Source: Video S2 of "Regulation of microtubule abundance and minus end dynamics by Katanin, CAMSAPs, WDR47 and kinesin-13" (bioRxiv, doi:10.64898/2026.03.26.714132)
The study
The authors use purified proteins, without cells, to test how the microtubule-severing ATPase katanin, the minus-end-binding CAMSAPs, WDR47 and kinesin-13 act on dynamic microtubules.

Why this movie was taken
It compares four doses of katanin p60/p80C on microtubules grown with 40 nM mCherry-CAMSAP3. Microtubules grow from GMPCPP-stabilised seeds attached to the coverslip, in 15 µM porcine tubulin with GTP and ATP; seeds carry a higher fraction of labelled tubulin than the free tubulin mix. TIRF microscopy. Yellow: tubulin; magenta: CAMSAP3, known to decorate lattice grown from the minus end; cyan: katanin (SNAP-AF647); overlap of all three looks white. Four panels, each a separate assay: 5 nM (top left), 40 nM (top right), 100 nM (bottom left), 200 nM (bottom right). Katanin is flowed in 5 min after the movie starts, with CAMSAP3 kept present; a label marks this. Frames every 3 s; printed clock 00:00 to 20:00 min. Scale bar 5 µm.

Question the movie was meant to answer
What happens to CAMSAP3-decorated microtubules and their ends after katanin is added, where does katanin appear, and does this depend on its concentration?

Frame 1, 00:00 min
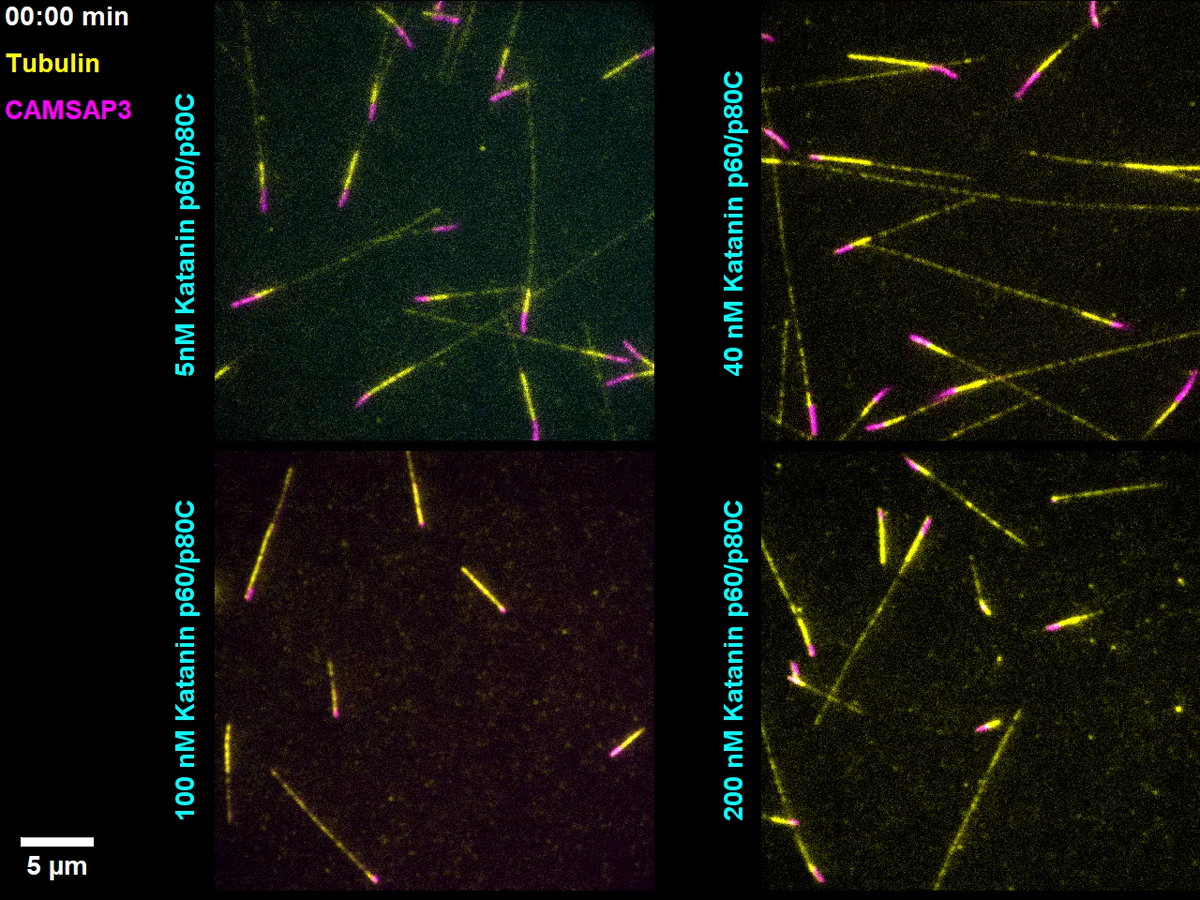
Each microtubule here grows from a stable GMPCPP seed, which carries more labelled tubulin than the lattice added from solution. GTP-tubulin adds quickly at the plus end, which switches between growth and shrinkage, and more slowly at the minus end. In other work CAMSAP2 and CAMSAP3 recognise growing minus ends and stay on the new lattice, stabilising it (PMC10940162). Katanin p60/p80C is an AAA ATPase known to pull tubulin out of the lattice, so it can cut a microtubule. It can also bind CAMSAPs, so CAMSAP3 might recruit it to the very lattice it stabilises. Adding katanin at 5 min will test what that pairing does and at what dose.

For now the filaments are polar and mostly intact. Most seeds carry a CAMSAP3-coated stretch on one side, marking the minus end, and many extend a long, dim plus-end lattice from the other, without CAMSAP3. The coated stretches reach about 1–3 µm in the 5 and 40 nM assays but only about 0.6–1.8 µm in the 100 and 200 nM ones, where plus-end lattices also tend to be shorter. Katanin is not yet present, so these differences are starting variation, probably in growth time or assay conditions, and each panel must be judged against its own baseline. The faint katanin-channel haze in the 5 nM panel is background.

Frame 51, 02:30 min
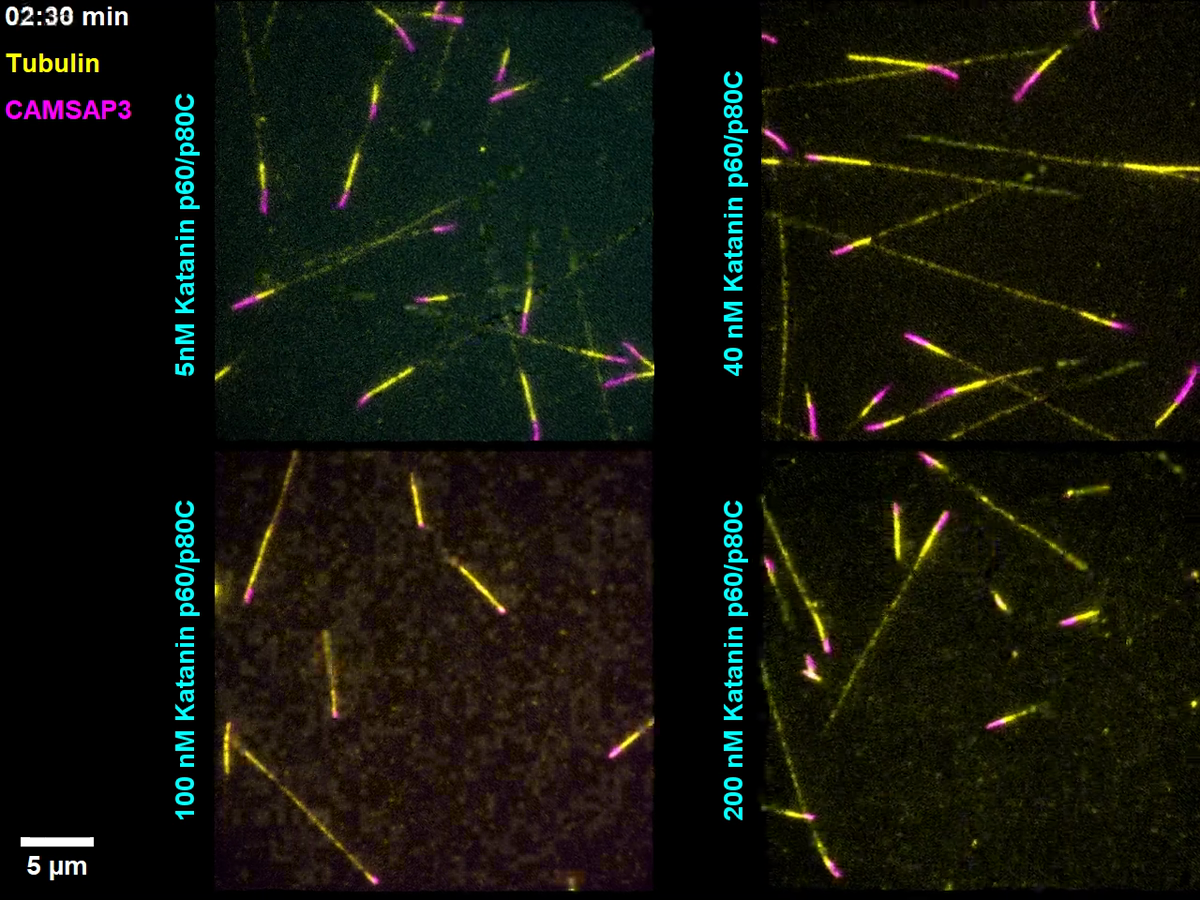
The plus ends are cycling through dynamic instability while the CAMSAP3-coated minus-end stretches stay put, which gives the baseline before katanin is added. In the 40 nM assay, one dim plus-end lattice lengthens by several micrometres while others vanish back to their seeds. In the 5 nM assay, a long lattice is lost and its seed then starts to regrow one. The 200 nM assay shows a full cycle: one plus end loses its lattice within about a minute and then extends a new, shorter one, while a neighbour grows steadily. A 100 nM plus end also shortens and regrows.

Such fast loss followed by slower regrowth probably reflects loss of the GTP cap, then rescue or renewed growth at the stable seed. Most CAMSAP3 stretches keep nearly the same length and stay attached, consistent with slow, protected minus ends. Lattice loss alone therefore cannot be taken as severing later; cuts within a filament or loss of CAMSAP3-coated lattice would be more telling.

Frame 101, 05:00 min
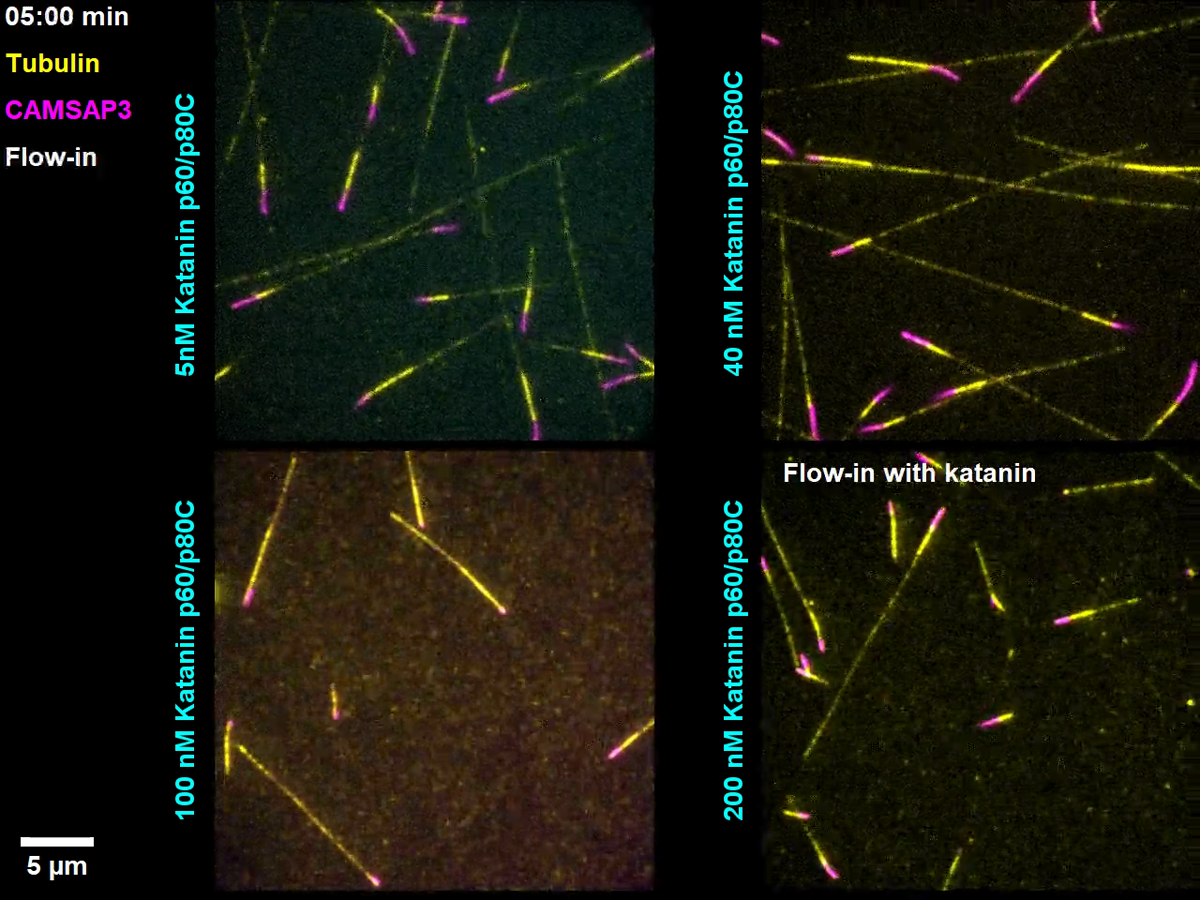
The plus ends keep cycling while the minus ends creep, so these five minutes give each assay a katanin-free baseline. In the 5 and 40 nM assays several dim lattices gain many micrometres and start to cross their neighbours, though others are lost, so the gain in visible polymer is modest. In the 100 nM assay, one plus end adds roughly 5 µm at about 2 µm/min, while a neighbour slows as it reaches about 8 µm and then loses nearly all its lattice in little more than 10 s. It leaves a short stub, probably the seed, with its CAMSAP3 cap in place. Several 200 nM plus ends also collapse while others extend.

At 5 nM, CAMSAP3 stretches lengthen by no more than about 0.3 µm over the whole baseline, on average about 0.04 µm/min and so some fifty times slower than the plus ends. They survive the collapses, which fits the idea that CAMSAP3 protects the lattice it coats but not the bare plus-end side.

Katanin flow-in is marked so far only at 200 nM. No filament yet carries detectable katanin, so none of these losses can be its work.

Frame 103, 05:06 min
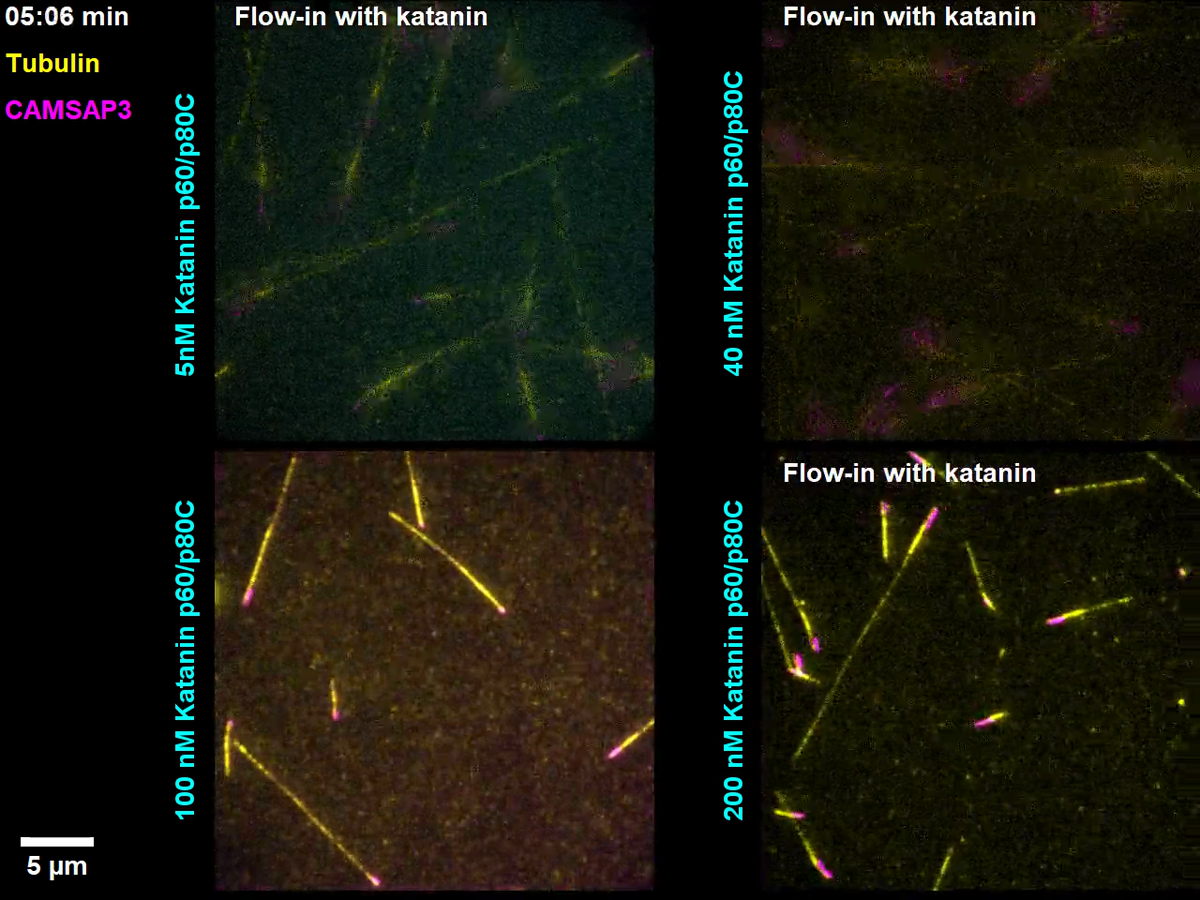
Katanin is entering the chambers, but the microtubules show no response to it yet. The flow-in label came on first in the 200 nM assay, then at 5 nM and now at 40 nM. The 100 nM assay is still unlabelled, so exposure starts a few seconds apart in each panel.

In the 5 nM assay, some dim plus-end lattices bend just as flow begins. This probably reflects drag on the unanchored lattice, since the seeds are held to the glass. Filaments at 5 and 40 nM then blur and dim together, CAMSAP3 stretches included, which is focus loss during the exchange and not disassembly or CAMSAP3 release.

The 200 nM filaments, still in focus, shift together slightly but remain unbroken, keep their CAMSAP3 caps and carry no visible katanin. Either the enzyme has not yet reached the surface or too little has bound to detect or to cut.

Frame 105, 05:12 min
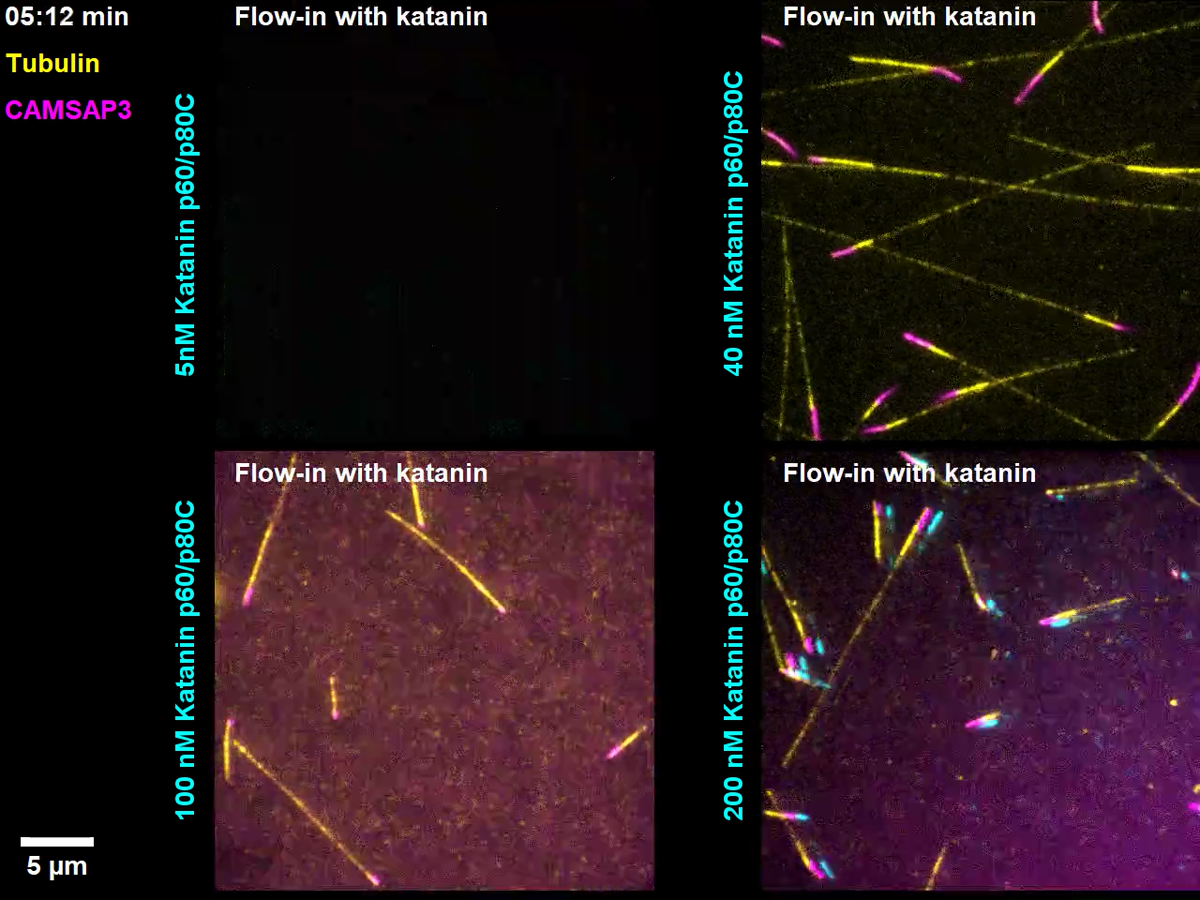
Katanin at 200 nM has now reached the surface and gathers on the CAMSAP3-coated minus-end stretches. It goes from undetectable to bright on nearly all of them within one 3 s frame, while the bare plus-end lattices stay almost free of it. This selectivity fits recruitment by CAMSAP3 rather than general lattice binding, though katanin on the adjoining seed cannot be excluded. The apparent side-by-side separation of katanin and CAMSAP3 afterwards is a shift between channel exposures during flow, not release. No coated stretch is visibly cut or shortened yet, so binding precedes any detectable severing.

The 40 nM microtubules are back in focus, intact and CAMSAP3-capped, without visible katanin, confirming that their dimming was optical. Those at 5 nM also reappeared intact, with some long plus-end lattices still bent, before that panel went blank, which is missing image signal, not disassembly. Flow has only now been marked at 100 nM. Arrival times still differ, so dose cannot yet be compared.

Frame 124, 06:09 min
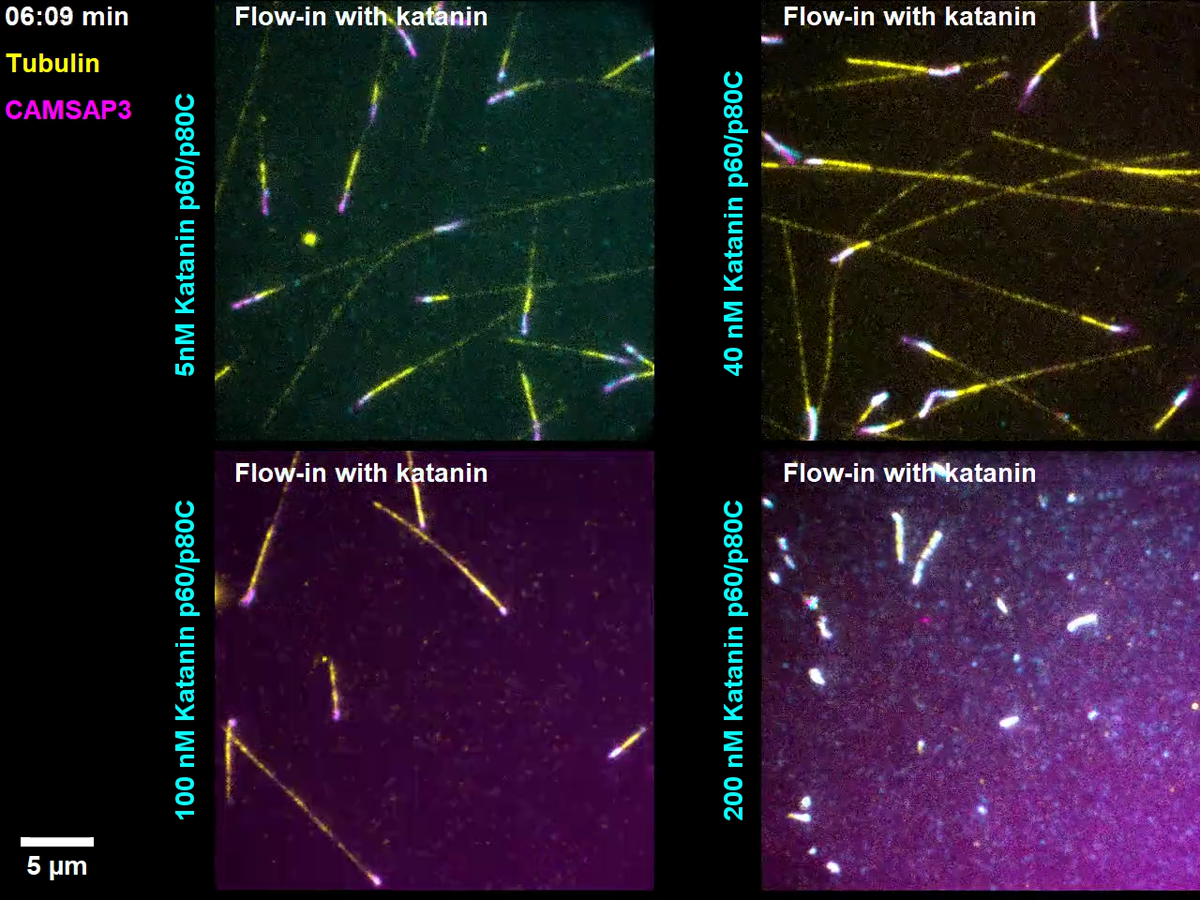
Katanin at 200 nM now dismantles the microtubules, overrunning its initial preference for CAMSAP3-coated lattice. Within 10–20 s it spreads along seeds and bare plus-end lattices. A long lattice breaks partway along and disappears by 05:42, then longer remnants separate into a row of pieces. Such internal breaks point to severing; depolymerisation from the new ends probably clears much of the GDP lattice. Short fragments carrying tubulin, CAMSAP3 and katanin remain, so CAMSAP3 does not prevent cutting at this dose.

At 40 nM, katanin concentrates on CAMSAP3 stretches by 05:42 while bare lattices mostly survive. Some coated stretches later bend sharply, perhaps where tubulin extraction has weakened the wall, though flow or loose attachment could contribute. At 5 nM, katanin binds the same stretches weakly, without clear cutting.

At 100 nM, katanin becomes detectable on caps and a seed only around 05:54, about 45 s later than at 200 nM, so its still-intact filaments cannot yet be ranked by dose.

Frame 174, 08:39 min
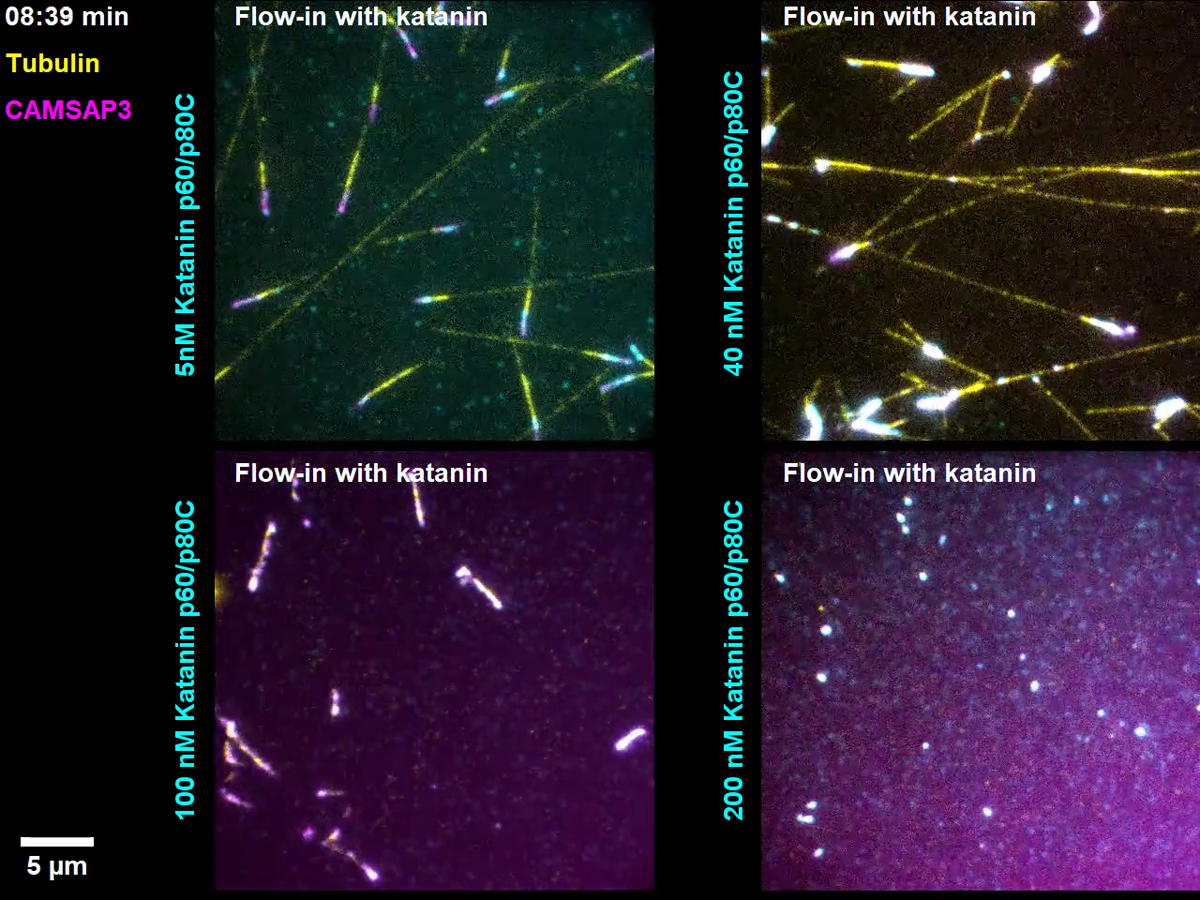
Katanin's effect now diverges by dose, and at 40 nM cutting comes before apparent amplification. The kinked CAMSAP3 stretches give way first: one swings about its bend and loses about half its CAMSAP3 signal between 06:12 and 06:18, and another parts into two pieces by 06:33. Some bare lattices vanish too, so visible polymer falls by roughly a fifth to a quarter and regains its starting level only by 08:39. Meanwhile the remaining coated stumps brighten in katanin and CAMSAP3 and, from about 07:15–07:30, sprout dim lattices. Spots of both proteins also appear along bare lattice. One piece about 2.7 µm long, with such a spot at one end, first shows at 06:09 beside a shrinking lattice and grows from its other end to about 8 µm by 08:39. That is about 2 µm/min, a plus-end rate, so it is probably a severed fragment whose minus end CAMSAP3 protects, although its release was not seen. Nucleation at the clusters could contribute elsewhere.

At 200 nM, even the short remnants, probably including GMPCPP seeds, split into rows of pieces and then dots, with no visible regrowth. At 100 nM, a long lattice breaks internally by about 07:24, some 90 s after katanin became detectable there, and fragments carrying CAMSAP3 and katanin persist. Loss appears slower than at 200 nM.

At 5 nM, plus ends keep cycling and the coated stretches stay largely intact, but their free ends now advance only about 0.01–0.02 µm/min. Weak katanin binding may therefore already slow minus-end growth, although these movements are near the measuring limit.

